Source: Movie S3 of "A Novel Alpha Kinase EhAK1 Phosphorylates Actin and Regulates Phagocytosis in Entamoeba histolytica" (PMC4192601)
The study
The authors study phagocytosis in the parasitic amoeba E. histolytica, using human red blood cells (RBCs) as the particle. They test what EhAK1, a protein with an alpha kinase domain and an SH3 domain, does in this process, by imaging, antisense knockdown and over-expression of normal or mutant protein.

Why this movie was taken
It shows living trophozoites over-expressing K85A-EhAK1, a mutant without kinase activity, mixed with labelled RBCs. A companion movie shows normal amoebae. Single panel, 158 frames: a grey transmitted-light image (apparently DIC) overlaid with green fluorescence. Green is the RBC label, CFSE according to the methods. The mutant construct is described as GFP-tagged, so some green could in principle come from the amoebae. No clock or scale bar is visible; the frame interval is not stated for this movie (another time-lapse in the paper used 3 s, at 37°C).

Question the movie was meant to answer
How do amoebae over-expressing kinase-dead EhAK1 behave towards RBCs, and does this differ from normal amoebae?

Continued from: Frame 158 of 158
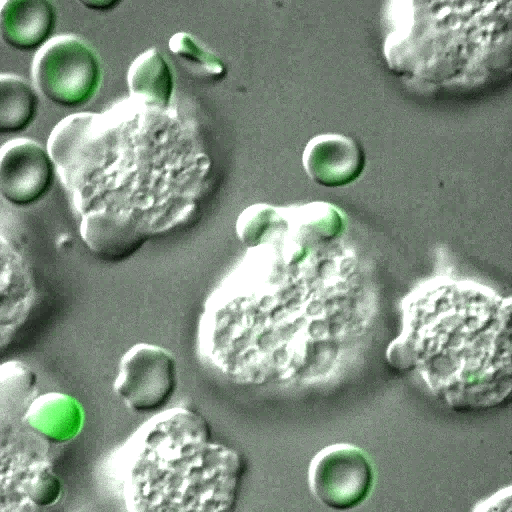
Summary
E. histolytica eats red cells by binding them, building an actin cup and closing it into a phagosome. EhAK1 acts in the actin step; here an excess of kinase-dead protein may compete with the native enzyme. The movie opens with red cells mostly free (frame 1). By frames 2–3 the centre amoeba has one red cell on its flank, and it still holds it at frame 158. The prey cycles between stretched and relaxed: teardrop (7), dome (15), teardrop (31–37), partly drawn in (57), angular and bare (75), tailed leaf (107), dome (125), creased leaf (158). Actomyosin traction that repeatedly fails, with elastic recoil of the red cell, is the probable cause. The lower amoeba does not keep everything it holds: its rounder prey moves off and disappears as a clear lobe rises beneath it (30–36), probably released. It keeps two others to the end. Their dome shapes are obscured near 145, when overexposure hides label, and both are bare again by 153–158. Blebs form throughout, mostly away from prey. At 3 s per frame, which is not confirmed for this movie, this would span about 8 minutes.

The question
Partly answered. Amoebae in this K85A sample bind, hold and deform red cells, but I saw no whole cell engulfed. Frame 57 is the nearest approach, and it reversed by 75; one half-sunk labelled body at 158 has no visible history. The companion movie of normal amoebae (S2, 105 frames) differs in one respect: from frame 76 a labelled body nearly as large as a free red cell lies deep in the granular cytoplasm of one amoeba and travels with it for over 25 frames. Its entry is not seen, because it appears with a focus change. Normal amoebae there also hold, stretch and share red cells for tens of frames, so prolonged holding and deformation are not by themselves mutant features. The two movies therefore suggest a defect after attachment, in cup extension or closure, but with few amoebae each they cannot give a rate. Later counts from other work agree: K85A over-expression cut red cell uptake by 68%, and cup-to-phagosome progression is said to need the active kinase (PMC4703981). Depth is uncertain, overexposed areas can hide label, actin is unlabelled, and no amoeba-wide GFP confirms expression in each cell.

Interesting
1. Traction on prey rises and falls without releasing it (frames 7–15, 107–125). Adhesion and pulling may be separable from closure. I am fairly sure of the shape changes, less sure of their cause, since turning contributes and normal amoebae stretch prey too. EhAK1's SH3 domain binds the Arp2/3 subunit EhARPC1 in other work (PMC4672914), so an inactive protein may still bring in Arp2/3 without the phosphorylation that follows; this is a guess. Test: image actin, Arp2/3 and myosin II in 3D, in both strains.

2. Small CFSE-range bodies lie inside amoebae without whole prey (107, 158). Amoebae are known to nibble human cells, so biting may survive when whole-cell uptake fails. Similar specks occur in the normal amoebae of S2, some beside refractile granules, so confidence that they are fragments is low and they are no mark of the mutant. The larger spot in the lower amoeba (156–158) is the better candidate. Test: use a red membrane label on red cells and count fragments in both strains.

3. Smooth, granule-poor lobes swell away from held prey (158), one pushes free red cells aside (125), and one rises as held prey is lost (30–36). Cortical pressure may be poorly coupled to the contact site and may even dislodge prey. Confidence is moderate for blebbing, low for a link to EhAK1, since normal amoebae also bleb. Test: map bleb positions and prey losses in both strains, with a cortical actin reporter.

